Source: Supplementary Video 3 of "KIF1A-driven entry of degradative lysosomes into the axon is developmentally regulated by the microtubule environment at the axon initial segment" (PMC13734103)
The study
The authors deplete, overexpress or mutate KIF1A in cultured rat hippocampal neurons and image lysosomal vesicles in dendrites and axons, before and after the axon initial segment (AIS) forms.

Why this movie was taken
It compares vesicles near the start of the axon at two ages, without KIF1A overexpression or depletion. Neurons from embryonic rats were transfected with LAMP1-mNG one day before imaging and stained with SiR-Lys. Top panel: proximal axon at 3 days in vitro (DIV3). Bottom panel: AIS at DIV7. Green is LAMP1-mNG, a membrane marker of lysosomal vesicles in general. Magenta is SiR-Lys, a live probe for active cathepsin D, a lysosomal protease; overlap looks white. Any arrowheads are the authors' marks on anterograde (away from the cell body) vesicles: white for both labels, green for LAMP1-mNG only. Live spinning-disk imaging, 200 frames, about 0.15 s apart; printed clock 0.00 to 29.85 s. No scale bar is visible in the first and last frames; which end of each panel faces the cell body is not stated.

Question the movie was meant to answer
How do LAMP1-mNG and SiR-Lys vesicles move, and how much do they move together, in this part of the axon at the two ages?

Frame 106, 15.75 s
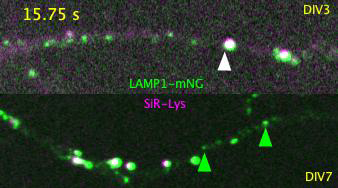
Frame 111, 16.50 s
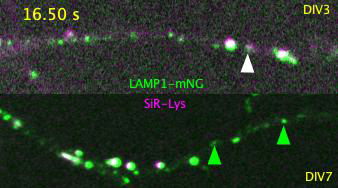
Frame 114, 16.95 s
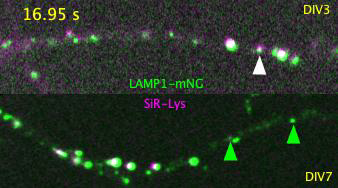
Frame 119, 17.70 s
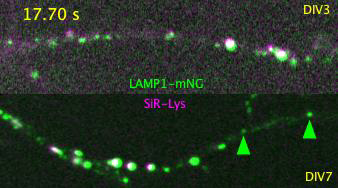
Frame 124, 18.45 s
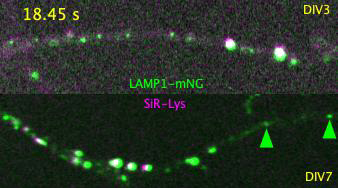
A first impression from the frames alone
A long-parked LAMP1 vesicle is missing after the retrograde double-positive moves through its position. Seen: a LAMP1 vesicle stays at nearly one place, with only slight drift, from the start until the creeping double-positive reaches it at about 15.75-17 s. Once the double-positive has moved on (about 24.6 s onward), that place is empty. Near 17.7-18.5 s a small LAMP1 vesicle leaves this crowd retrograde, and a SiR-Lys-rich carrier crosses it outward. Inference: the parked vesicle may have been mobilised and left, carried along, or absorbed. The last would be the exception to the many meetings that ended in passing. The notes follow the lagging vesicle on the far side but not this loss.

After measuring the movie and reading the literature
Parked lysosome was hidden, then probably left outward
In one event, a small lysosome-type vesicle that seemed to vanish when a bigger one passed over it was probably hidden by its glare and then left along the axon, away from the cell body, at close to its original brightness.

This is one event, and its central step is hidden. A large, saturated LAMP1/SiR-Lys vesicle covers the place where a small parked LAMP1 vesicle sat, so nothing here can follow the small one through. What follows is inference from before and after.

The emptying is real. The parked site falls from about 2,400-4,750 units to 430-950, close to bare axon, while its neighbours stay. It is also the exception: of four parked sites measured around a pass by a large retrograde vesicle, only this one was empty once that vesicle had moved on.

The small vesicle seen leaving toward the cell body is probably not the parked one. It comes from a lower lobe while the parked vesicle's lobe is still visible, and it is dimmer and narrower.

The better candidate separates on the outer side at frames 148-150 and travels away from the cell body. When it parks again it measures 4,872±223 against 4,702±358 for the original, with similar width and red-to-green ratio. Extra light on the large vesicle's rim lasts through the masked interval and ends as this vesicle leaves. I put concealment followed by renewed outward movement at about 75%.

Several results count against certainty. The candidate is about 25-33% brighter and redder on exit than the parked vesicle was. One faint arrival, L, enters the blob and has no resolved exit, so two vesicles may have left together. Absorption is not excluded by light alone: in simulation, saturation would shrink the expected gain to about 2,750-4,250 units, and the rim test cannot see a centred vesicle. The large vesicle lost about 2,580 units over the same period while another parked vesicle brightened, so gains and losses could be mixed. Absorption stays at about 8%, mainly because a matching vesicle leaves.

A causal role for the meeting is untested. Another parked vesicle in this axon starts moving at frame 73 far from the large one. In the DIV7 panel one remains after a close pass and leaves outward more than 3 s later. The other movies opened carry no LAMP1 label.

Figure S5b plots this same axon, with the parked line ending at the thick line and an outward line emerging, unmarked. The passages read do not discuss it. The nearest paper opened, PMC10645962, describes stalling, collisions and renewed movement of cargoes elsewhere. What remains is a single, probably ordinary stop-and-go event, of low interest.

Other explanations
1. Absorbed by DP (about 8%). The light budget alone does not exclude it. In a simulation adding P to DP with clipping at 255, green rises only about 2,750 (P at DP's centre) to 4,250 (spread over DP), frame SD about 1,000; the rim test does not detect a centred P at all (60.4 to 61.5). DP also lost about 2,580 between frames 60-77 and 152-185, while the parked vesicle at x~292 brightened from 69 to 133, so a simultaneous loss could hide a gain. Against: no net gain, and Q leaves with P's properties.
2. P left retrograde as D (about 5%). Against: P's lobe is still present while D is separate; D is dimmer and smaller.
3. Lasting carriage by DP (about 3%). Against: DP is compact after frame 150 (fit axes about 4.1 x 3.7 px, from 6.0 x 4.2, where 6 is the fit limit). A short shared stay is not excluded.
4. Q is mainly another arrival, or P plus L (about 9%). F has its own exit at frame 146 in line with its speed; L is dimmer than Q.
5. Focus loss or bleaching: excluded for practical purposes by steady neighbours.

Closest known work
PMC13734103 (source; opened in passages, Figure S5 viewed): the event is drawn in the S5b kymograph, not described.
PMC10645962 (opened in passages): nearest by mechanism. Cargoes in crowded cells stall, jam, collide head-on, turn round and move again. Same: meeting or pausing followed by renewed movement. Differs: label-free tracking, not LAMP1 vesicles in axons. Left as new: only this single LAMP1 example, with no causal test.
PMC7478246 (word search only): no matching passage on collisions or pauses.
PMC7873188 (search summary only, not opened): synaptic vesicle precursors pause at microtubule ends and resume.
PMC9718525 (search summary only, not opened): axonal LAMP1 organelle trafficking in vivo; relation not checked.

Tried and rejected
Rim-light test for absorption: fails its own positive control for a centred vesicle, so not used as evidence against absorption. Single-Gaussian DP volume: hit its width limit during overlap. Bookkeeping of all entries and exits: does not close (L unresolved). Movies 1, 2, 4: no LAMP1 label, so no test. DIV7 x~157 as a repeat of release on contact: rejected because of the delay.

